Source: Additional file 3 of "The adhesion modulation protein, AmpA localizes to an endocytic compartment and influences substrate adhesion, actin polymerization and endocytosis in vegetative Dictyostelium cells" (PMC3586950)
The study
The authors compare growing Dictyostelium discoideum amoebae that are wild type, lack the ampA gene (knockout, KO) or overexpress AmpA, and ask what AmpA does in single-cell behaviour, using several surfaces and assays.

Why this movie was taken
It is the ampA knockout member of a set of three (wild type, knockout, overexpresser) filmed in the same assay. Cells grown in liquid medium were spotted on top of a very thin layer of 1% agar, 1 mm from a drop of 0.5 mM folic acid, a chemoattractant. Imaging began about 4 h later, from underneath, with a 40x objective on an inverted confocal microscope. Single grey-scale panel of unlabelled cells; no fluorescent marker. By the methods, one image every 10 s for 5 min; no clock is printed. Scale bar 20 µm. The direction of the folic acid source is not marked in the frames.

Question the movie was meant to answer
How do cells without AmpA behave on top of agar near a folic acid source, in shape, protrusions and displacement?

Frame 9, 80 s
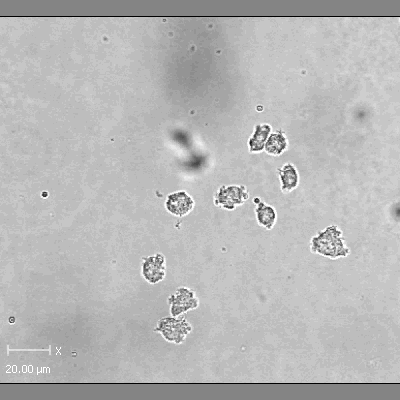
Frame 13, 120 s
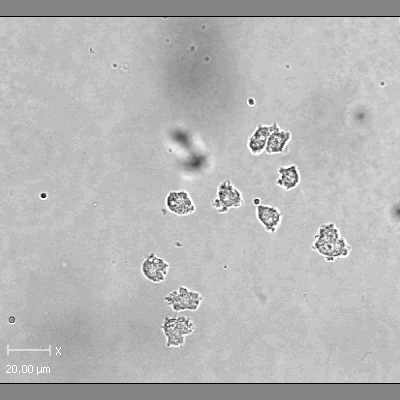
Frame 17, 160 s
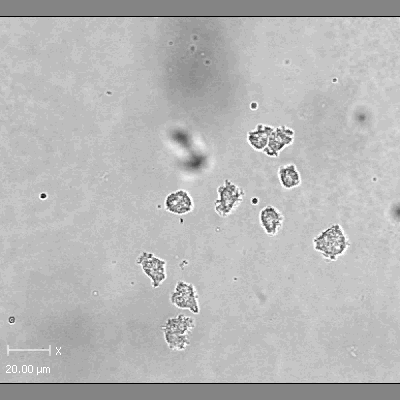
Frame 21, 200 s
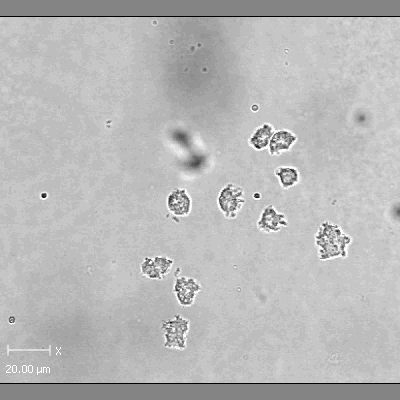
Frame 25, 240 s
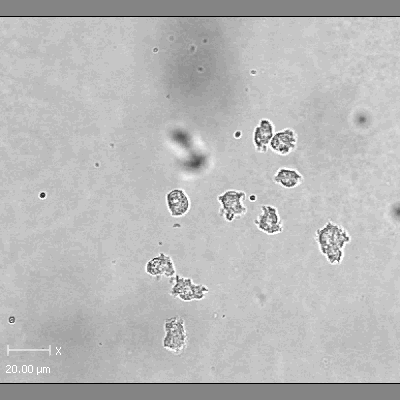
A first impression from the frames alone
A thin thread outlasts the broad contact; one partner advances fastest just after it disappears. Seen: the bodies part after about 90 s, a thread spans the gap from about 110 s, it is faint at 150 s and gone by 160 s. The upper partner then makes its quickest advance so far (about 3 µm by 200 s) and ends about 11 µm from its start, while the lower partner nets only about 2 µm. Inference: the thread may be a mechanical leash (membrane tether, retraction fibre or division bridge) whose loss frees one cell. If this recurs, part of the knockout travel defect could come from slow separation of neighbours rather than from weak protrusion. It is one event, so the order could be chance.

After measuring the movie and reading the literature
A parting thread that is probably no leash
In the one pair of AmpA-lacking amoebae that could be examined, a hair-thin strand spans the gap as they part, and a faint line is still detected there during one cell's quickest move, so the film does not support the idea that losing the strand set that cell free.

The tests that could decide this, many aligned partings and thread cutting, cannot be run on one short movie. What follows is one event.

Two ampA-null amoebae lie side by side and part. The first reader saw a thin thread outlast the contact, vanish by 160 s, and one partner then move fastest, and suggested a leash.

The thread is real. In 4 of 4 frames at 110-140 s a dark line crosses the gap well above the same search in blank agar, without stage drift. The stated timing is not secure. The line is marginal at 150-160 s, but within a window around the old contact it exceeds every blank search in 3 of 3 frames at 170-190 s, its upper end moving with the upper cell's rear. This needs caution: the window was chosen after seeing the line, and a wider search confirmed only 170 s.

The upper cell moves at about 5.9 µm/min at 160-190 s, 5.8 in the next step, during which the line is lost, 1.6 before and 1.3 after. Its front had begun to advance at 140 s, with the thread still clear. So the fast move mostly coincides with a detectable line rather than following its loss. That fits a cell crawling off and drawing out a residue of the contact. The move is the largest in the field, 3.3-3.9 µm in 40 s, against at most 2.9 µm in eight other cells; that 2.9 µm belongs to the top pair, which parts with no visible thread. A particle met at about 200-220 s may explain both the advance and the slowing. The lower cell ends 3.5-3.9 µm from its start, not about 2.

Untested: composition, force and any role of AmpA. A retraction fibre or tether is likeliest; a division bridge is unlikely but not excluded. If the line at 170-190 s is a new filament, the leash survives.

Elsewhere, faint links are seen by eye in one overexpresser pair on agar, which failed my numeric test, and one knockout pair under agar, but not in one wild-type parting. This is too few to compare genotypes.

The source paper does not mention threads or pair separation in the passages read or in Figure 1. Threads between or behind Dictyostelium cells are published as nanotubes and as retraction fibres; tension release after contact is published in fly cells. The strand is ordinary, and its proposed part in the knockout's travel defect has no support here.

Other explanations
1. Mechanical leash whose loss frees the cell (first reader): about 8%. For: the fast phase starts when the line is weakest (150-160 s). Against: front advances earlier, a line is detected at 170-190 s during the fast phase, speed falls after it is lost. n = 1.
2. A new filopodium from the lower cell replaces the first thread in frames 17-20: about 25%, overlapping with 1. For: lower cell shows spikes there; weak signal at 150-160 s. Against: fitted ends change smoothly.
3. Response to a drifting twin particle met by the upper cell about 200-220 s: about 25% that it contributes; compatible with the main explanation. Not tested.
4. Cytokinetic bridge: about 7%. Against: broad ruffling contact for 90 s, no rounding or furrow. The pair already touches at the start and no tubulin was imaged.
5. Optical halo effect: under 5% for frames 12-15, about 10% for the faint frames 16-20. Halos here are bright, the line dark and localised, but no cell-edge null was run.
6. Ordinary fluctuation in speed: about 20%, compatible with the main explanation; the best 40 s exceeds every other window, by 0.4-1 µm.

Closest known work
Nearest: PMC13410376 (opened), nanotubes between Dictyostelium amoebae, 10-90 µm long, 0.5-1.2 µm wide, not cytokinesis remnants; names cell dislodgement as a plausible origin. Same: thin links between amoebae. Differs: longer, fluorescent, no ampA, no speed at thread loss in the passages read.
PMC12887596 (opened): retraction fibres and migrasomes behind Dictyostelium cells, including under-agar folate chemotaxis. Differs: fibres left on the substrate, not to a neighbour.
PMC4398973 (opened): in colliding fly hemocytes, laser release of tension moves the cell body away from the cut. Same idea as the leash; different cell and structure, and tested.
PMC7213982 (opened): contact-following in Dictyostelium; threads not mentioned in the passages read.
Left as new: only that such a strand is seen in one ampA-null pair on agar; no new principle.

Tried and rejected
Two segmentations merged the pair or misplaced the border; replaced by a marker watershed checked in every frame and a dark-body version. The wider line search picked halo edges in frames 16, 17 and 19 and only equalled its null maximum in frame 20; the restricted search is therefore post hoc. The overexpresser line in S4 frame 6 failed the numeric test (0.003, null maximum about 0.010) though visible by eye: that test can miss a faint line, so 'undetected from 200 s' is not proof of absence. Drift and repeated frames excluded. Not run: a null from other cell-edge gaps, and a full count of partings in all movies.

